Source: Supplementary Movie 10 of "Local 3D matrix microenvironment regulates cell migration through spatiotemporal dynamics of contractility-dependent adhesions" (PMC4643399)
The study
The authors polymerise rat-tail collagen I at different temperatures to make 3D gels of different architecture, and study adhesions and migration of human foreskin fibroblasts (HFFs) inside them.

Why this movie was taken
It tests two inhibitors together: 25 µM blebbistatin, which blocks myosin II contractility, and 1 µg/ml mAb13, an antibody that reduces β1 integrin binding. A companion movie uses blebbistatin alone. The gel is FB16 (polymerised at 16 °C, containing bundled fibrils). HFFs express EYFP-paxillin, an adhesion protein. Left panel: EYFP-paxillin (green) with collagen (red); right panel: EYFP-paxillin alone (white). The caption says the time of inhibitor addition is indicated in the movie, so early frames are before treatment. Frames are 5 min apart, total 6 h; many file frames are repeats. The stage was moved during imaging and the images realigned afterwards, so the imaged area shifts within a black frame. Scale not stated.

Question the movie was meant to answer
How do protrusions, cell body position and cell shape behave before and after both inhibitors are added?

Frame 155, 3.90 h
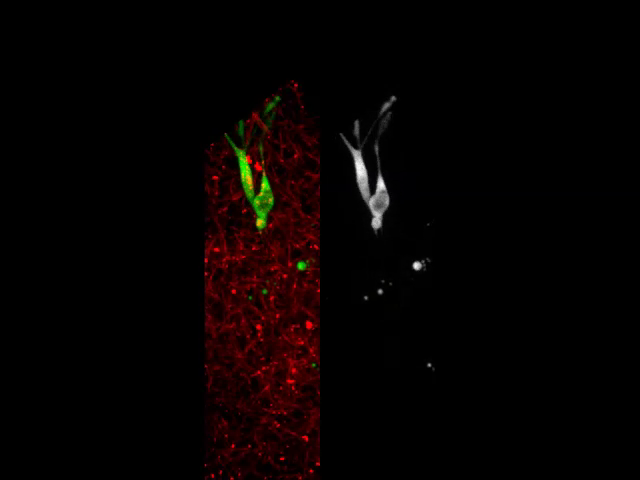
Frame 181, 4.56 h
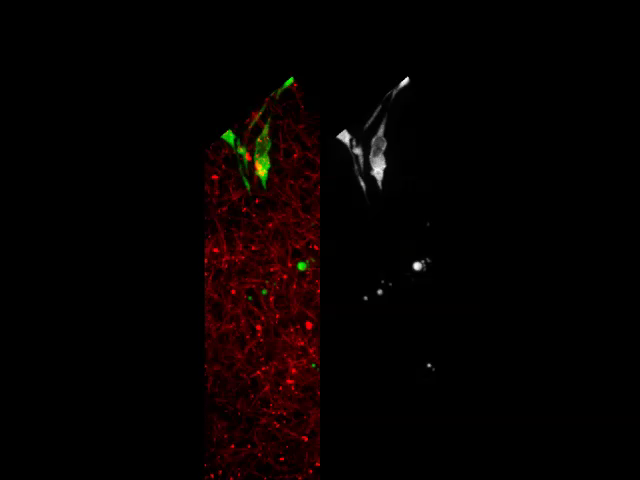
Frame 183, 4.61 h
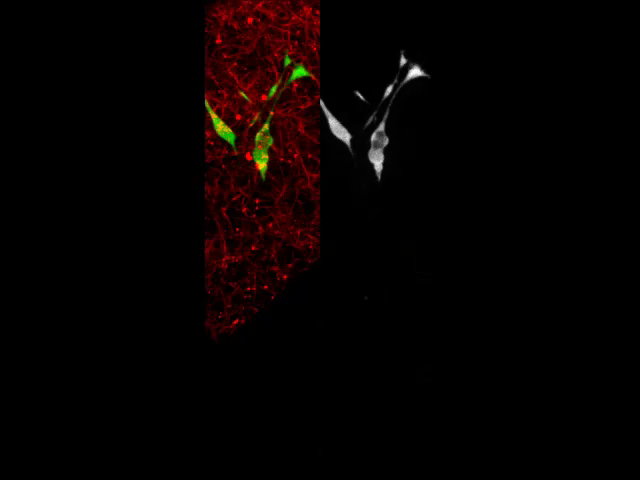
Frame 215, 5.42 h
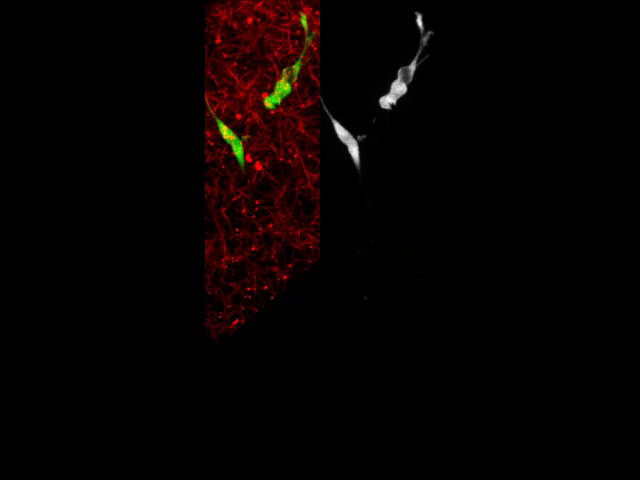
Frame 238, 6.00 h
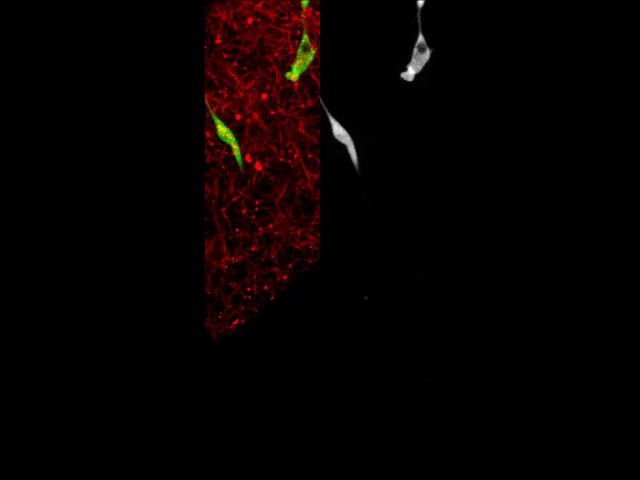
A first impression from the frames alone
An apparently nucleus-free fragment survives, reverses polarity and probes without travelling. Frames: the arm loses its last visible link by about 4.5 h, recoils its tails at 4.6 h and shows no nuclear gap. It then extends a faint process from its former rear, grows and loses a side branch, and shifts cytoplasm between its ends, yet stays in about the same place to 6 h. Established knowledge: enucleated cells can protrude and polarise, while 3D migration is impaired without a nucleus. Inference: under the same drugs and in the same gel, the nucleated part moves by jumps while the fragment does not. This makes an accidental paired comparison suggesting that the nucleus, or what is attached to it, matters even when contractility is low. The fragment runs out of the imaged area, so a hidden link or nucleus is possible.

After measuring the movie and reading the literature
Split-off fibroblast arm stays put, cause unclear
In one drug-treated fibroblast in collagen, an arm with no visible nucleus stays put after nearly splitting from the part with the nucleus, but the two seem briefly joined again about 45 minutes later and the arm runs out of the picture, so the movie cannot show that a missing nucleus is why it stays.

What cannot be settled comes first. This is one cell and one fragment. There is no nuclear or membrane label, and the fragment meets the edge of the imaged area. No other movie uses both inhibitors. In the one matched control cell, treated with blebbistatin alone, only small specks separated.

In the movie, a fibroblast given blebbistatin plus mAb13 grew two forward arms. The nucleus entered the right arm, and the left became a spindle with no visible nucleus. Over the last 95 minutes the visible spindle moved 11 px while the nucleated body moved 91 px, with 0.3 px gel drift. The spindle kept its signal. That part of the first reader's account holds.

The clean break at 4.5 h does not. At about 5.2-5.3 h the body's tail, a parcel of cytoplasm and a drawn-out corner of the spindle line up. At frame 212 the spindle-parcel gap is bridged well above control in both panels; at 209 it is above control only in the white panel. The parcel is then gone and the spindle's area makes its largest step of 19, though the intensity gain is within scatter. The spindle's signal shifts towards its lower end during this episode and partly returns. A late tether or contact is therefore a reasonable explanation for the apparent polarity reversal and side branch. It is not proved: the collagen nearby did not move detectably, the body's jump as the parcel vanished is one of four similar jumps, and overlap in projection remains possible.

The proposed role of the nucleus is not supported. After 4.6 h the pieces' displacements over 10 steps do not overlap (2.9-15.5 against 26-60 px), which does favour a real difference. But earlier, also after the drugs, the nucleus itself moved only 5-10 px over the same number of steps. The pieces also differ in size, shape, probable anchorage and how much of each is seen. Absence of a nucleus is one of several differences and was not tested.

The paper describes the body slipping through the gel; Fig. 7e shows this cell but ends near 3.9 h, before the split. Supplementary Figs 6 and 7 do not show this treatment.

Splitting through unretracted competing protrusions is known in dendritic cells, where the pieces migrate (PMC7265309), and a nuclear requirement in 3D is already reported (cited in PMC7500557). What remains new is a single fibroblast example under these two inhibitors, with a piece that stays. The best reading is an arm left behind by failed retraction, of modest interest.

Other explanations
1) Lack of a nucleus (or its attachments) stops travel: for it, in 1 of 1 pair the pieces' 10-step displacements do not overlap after 4.6 h, which differs from an ordinary pause of the late body. Against it: earlier, also after the drugs, the nucleus itself moved 5.0-10.3 px per 10 steps and 7 px over 14 steps, inside the fragment's range; size, shape, anchorage and field coverage differ. Main cause here ~0.15. 2) Not a free fragment (continues or links to another cell beyond the left edge): signal at the edge in most frames; ~0.25. 3) Projection overlap or contact without continuity at 207-215: ~0.4, because the two sides of the parcel are not well joined in the same frame. 4) Self-driven repolarisation of the fragment: timing with the bridge argues for pulling or contact, but no force was detected; ~0.3. 5) Drift, focus, bleaching: ~0.03 (drift 0.3 px, signal stable). 6) Hidden second nucleus in the fragment: ~0.07. These are not exclusive.

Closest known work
Nearest opened: PMC7265309 (Kopf 2020; passages): dendritic cells without microtubules or Lfc fail to retract competing protrusions and rupture into motile pieces/migratory cytoplasts (>25% of Lfc-/- cells in a path-choice device); coherence is also lost with nocodazole plus Y27632 in collagen. Same: competing arms, failed retraction, splitting. Differs: leukocytes, microtubule/RhoA route, pieces migrate. Left as new: one fibroblast example under blebbistatin plus mAb13 with a piece that stays. PMC7500557 (opened): cites enucleated cells polarising and migrating in 1D/2D but needing the nucleus for 3D (Graham 2018, not found to open); differs: deliberate enucleation. PMC9110550 (passages opened): ROCK inhibition in narrow collagen tracks lengthens cells, some drag the nucleus at the rear; no fragments in passages read. PMC4643399 (opened): same cell before the split. PMC12341899 and PMC4552846: search abstracts only, on enucleated locomotion and blebbing of anucleate fragments.

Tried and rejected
Measurements against my reading: collagen near the bridge shows no pull (at most 0.35 px per step); green-panel bridge at frame 209 is not above its control; body jump at 212-215 is not specific (3 of 4 large steps elsewhere); parcel-to-fragment intensity gain within scatter; late body and fragment displacement windows do not overlap, so the fragment is not merely showing a late-body pause. Connectivity by minimax threshold had changing seeds and compression halos, and was not relied on. The first body track suggested a retreat caused by including the front lamella; a check shows none. Script of a check failed and was corrected. Registration for frames 51-91 and 181-183 had low correlation (0.38, 0.34), so the early nuclear pause is approximate. Searches on fragment re-fusion and DOCK8 shattering gave no usable match.

